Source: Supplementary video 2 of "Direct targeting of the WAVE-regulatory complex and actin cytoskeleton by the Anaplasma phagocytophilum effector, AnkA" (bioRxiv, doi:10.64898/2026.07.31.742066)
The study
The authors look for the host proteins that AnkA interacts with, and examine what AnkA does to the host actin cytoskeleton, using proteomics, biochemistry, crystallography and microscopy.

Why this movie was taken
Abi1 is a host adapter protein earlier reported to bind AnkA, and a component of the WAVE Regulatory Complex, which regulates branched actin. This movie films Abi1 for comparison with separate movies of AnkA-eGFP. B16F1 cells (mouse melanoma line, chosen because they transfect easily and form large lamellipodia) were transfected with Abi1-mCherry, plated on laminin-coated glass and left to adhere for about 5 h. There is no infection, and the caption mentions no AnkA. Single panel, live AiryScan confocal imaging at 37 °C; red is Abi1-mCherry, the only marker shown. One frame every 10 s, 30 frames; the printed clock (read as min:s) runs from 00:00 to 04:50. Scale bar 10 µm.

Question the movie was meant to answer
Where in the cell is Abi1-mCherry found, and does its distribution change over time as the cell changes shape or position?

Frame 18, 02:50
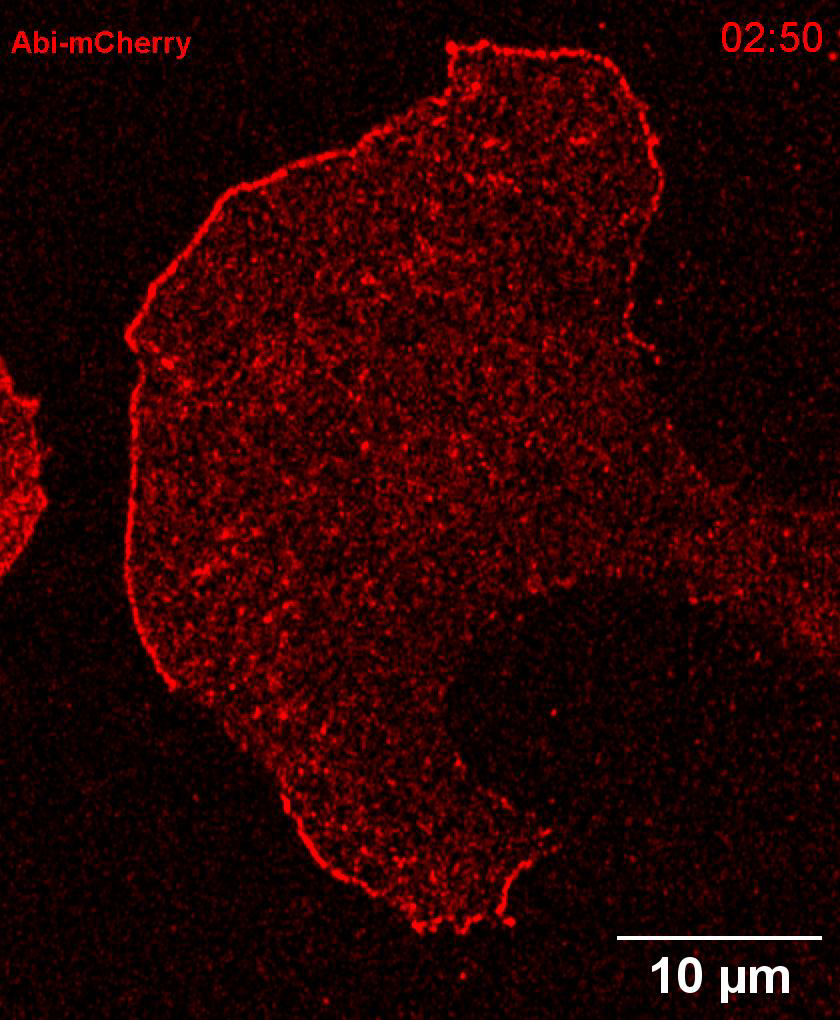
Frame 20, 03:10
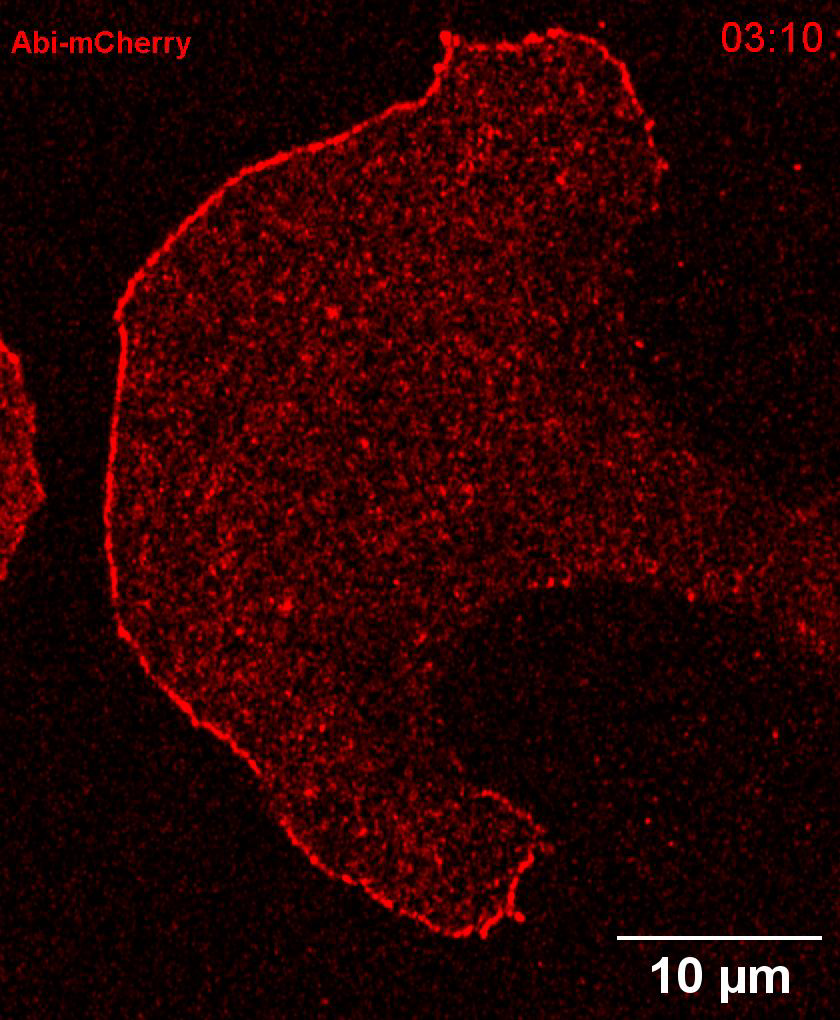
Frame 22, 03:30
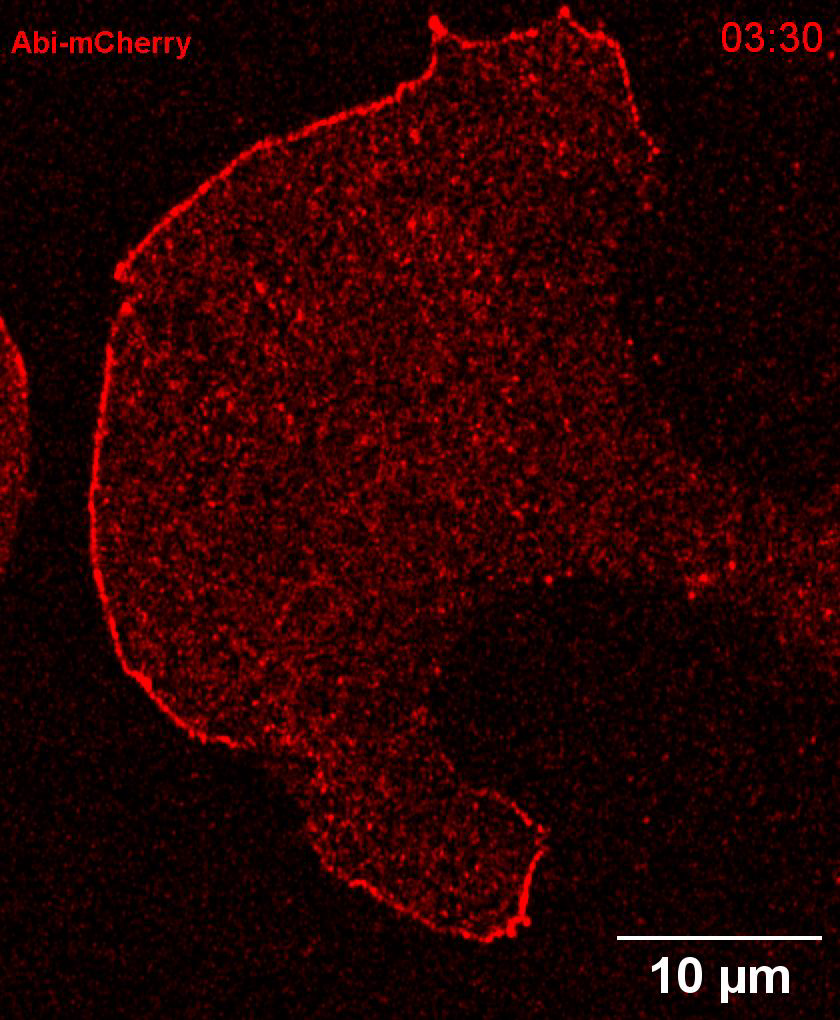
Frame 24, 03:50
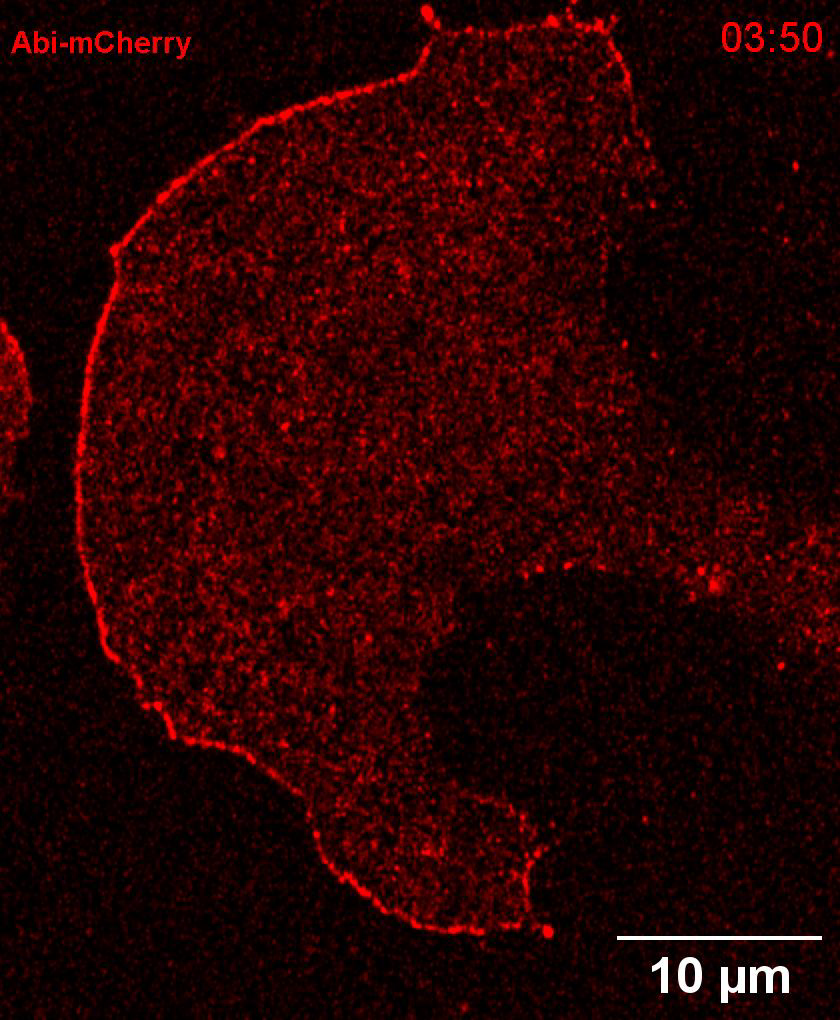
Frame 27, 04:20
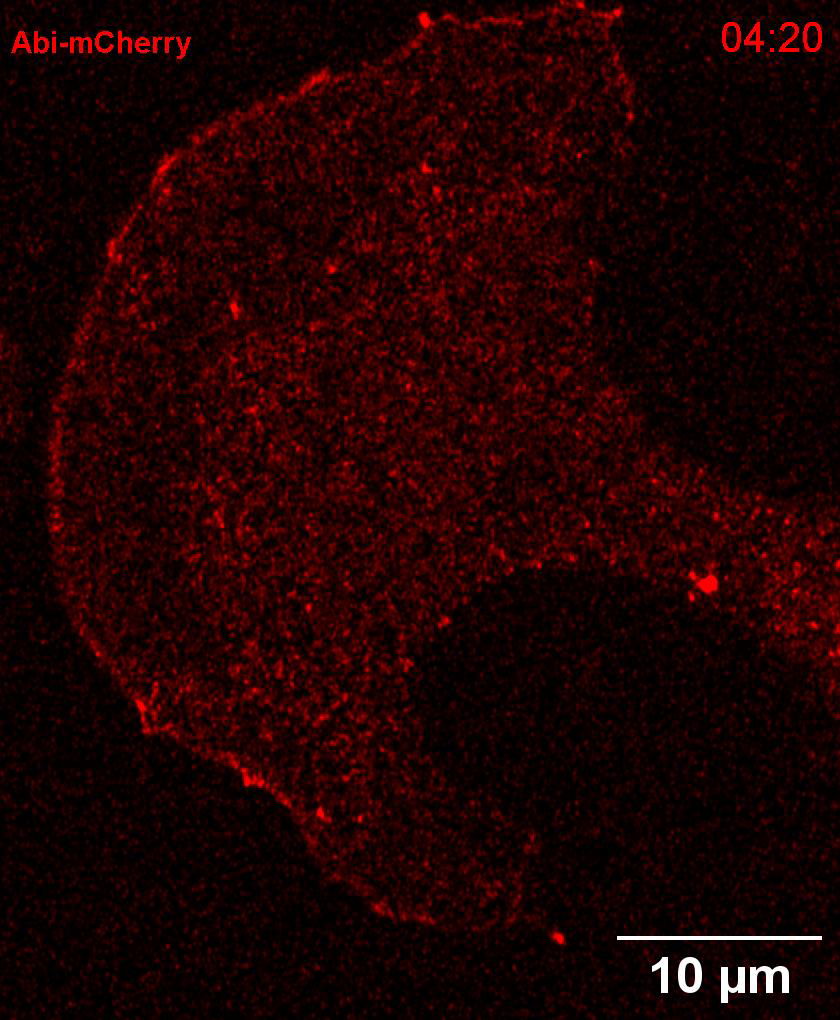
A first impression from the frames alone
The same flank seems to fail in two orders: Abi1 lost with little retreat, or retreat with Abi1 kept. Seen: at 02:50 the flank loses its Abi1 line over several µm while its edge pulls in only slightly, and it recovers by 03:00. At 04:40 the flank draws in about 1.5 µm with a strong Abi1 line still on it. At 00:50 the retreating edge also still carries patchy Abi1. Inference: there may be two failure modes, one starting from loss of WAVE complex recruitment and one from loss of adhesion or rearward network pull. Abi1 presence would then neither guarantee nor strictly predict local protrusion.

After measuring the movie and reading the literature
Abi1 usually leaves the edge as it retreats
In one filmed cell, the bright line of the actin-regulating protein Abi1 was lost during the same ten-second interval in 5 of the 7 well-focused retreats that started with a line, so the film is too slow to show two separate orders of failure, and one of the two events used to propose them was misread.

Sub-10 s timing, other Abi1-expressing cells, a membrane control and actin or adhesion markers were not available, so no cause can be assigned. The result describes one cell.

The first reader contrasted two events on the flank of a migrating B16F1 cell: at 02:50 Abi1 vanished with hardly any retreat, and at 04:40 the edge retreated with Abi1 still bright. It inferred two ways for a lamellipodium to fail.

The 02:50 event was misread. The Abi1 line is truly lost over about 6 µm, but the edge retreats 0.74 µm in the same 10 s, and still 0.69 µm when the bright line is removed from the segmentation. It matches the events at 02:10 and 03:20.

The 04:40 event is visible but compromised. The edge retreats a median 1.13 µm with a bright line, yet the focal plane has shifted and the dim periphery inflates the ratio. Most of the bright line sits where the edge moved about 0.4 µm; one stretch does combine 1.3 µm of retreat with a line.

Counting in-focus events on the lower flank, 5 of 7 retreats that began with a line lost it in the same frame; one was partial and one, at 00:50, kept it and lost it 10 s later. Of 11 patches where the line was lost, 7 coincided with retreat, 2 had only weak retreat, 1 preceded the retreat by a frame (03:10) and 1 followed it. So order may vary, but each non-coincident order rests on one small case, and jitter around one short lag would give the same picture. Rim signal correlates with the displacement just completed (r=0.46; shifted null at most 0.27) and negatively, -0.27, with the one to come, because a full line usually precedes each retreat.

In the AnkA-eGFP movie the rim is likewise dim on retreat and bright on advance, one cell, with no order favoured. Some apparent loss may be the edge lifting or folding: bright streaks lie behind the new edge at 02:10. One confocal plane cannot exclude this.

The paper reports edge localisation only, and its Figure 3B stills do not show these frames. The nearest paper opened, PMC8185649, already correlates WAVE-complex enrichment with edge velocity; PMC8478917 shows Abi1 at protruding B16-F1 edges. Nothing established here is new. Two failure modes remain an open question for 1-2 s imaging of many cells.

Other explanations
1. Focus change makes f29 look different: about 0.6 as a contributor. For: f27-30 lose upper rim and periphery while the stalk brightens. Against: the indented edge persists at f30, so the retreat is probably real. Untested: no z-stack.
2. The edge lifts or folds back as a ruffle, so the line leaves the plane or moves inward: about 0.35, compatible with the best explanation. For: bright streaks about 2 µm behind the new edge at f14, similar at f15-17 (seen by eye, not counted). Against: f18 and f21 show little.
3. Two true failure modes: about 0.1. For: one in-focus patch where loss leads (f20) and one event where retreat comes first (f6). Against: one small case each in one cell, neither being the 02:50 event; a single lag with jitter under 10 s predicts the same.
4. Segmentation bias from losing a bright line: rejected as the cause of the f18 retreat (0.78 -> 0.69 µm when clipped).

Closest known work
Nearest: PMC8185649 (opened): WAVE complex (Hem1) enrichment correlates with edge velocity in one displayed dHL60 cell (Spearman 0.613) and a closing endothelial hole (0.556). Same: coupling of WAVE signal to edge velocity. Differs: cell type, subunit, no order-of-loss analysis in the passages read. Left as new after this: nothing established; only the untested question of order.
PMC8478917 (opened): Abi1 at the very edge of protruding lamellipodia in live B16-F1 cells; describes protruding segments interrupted by small retractions. Differs: asks about NHSL1.
PMC7326921 (opened): Abi1 and F-actin advance together at the edge of smooth muscle cells. Differs: no retraction order in passages read.
PMC10272187 (opened): ABI1 complexes and protrusion persistence; no lag result in passages read.
PMC5923236 (abstract only): subcellular protrusion classes with different actin-regulator dynamics. PMC12752515 (abstract only): Rap2 on retracting lamellipodial ruffles.
From memory, not opened, a lead only: early B16-F1 studies of Abi and Scar/WAVE at protruding but not retracting tips.

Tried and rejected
My first wording, 'nearly always lost', was too strong: the event count gives 5 of 7. 'Zero-lag peak' in the AnkA movie also dropped: without defocused frames 6-7, r is 0.41 for the frame before and 0.43 for the frame after the displacement interval, so neither order is favoured (a check had included those frames). Abi1 differs (-0.27 and 0.46), from one cell each, so not interpreted further. Frames 8-11 and 27-30 excluded for defocus; in them the ratio-displacement relation is scrambled. Apparent retreats at f9-12 are refocus jumps. A f26 retreat fell under the 1.5 µm length limit and had ratio 1.97; a f17 retreat at the flank end began with the line already lost (1.19) and likewise fell out. Counts depend on these limits. Possible recurrence of retreats and travel of the f14 retreat up the rim noted, not tested.

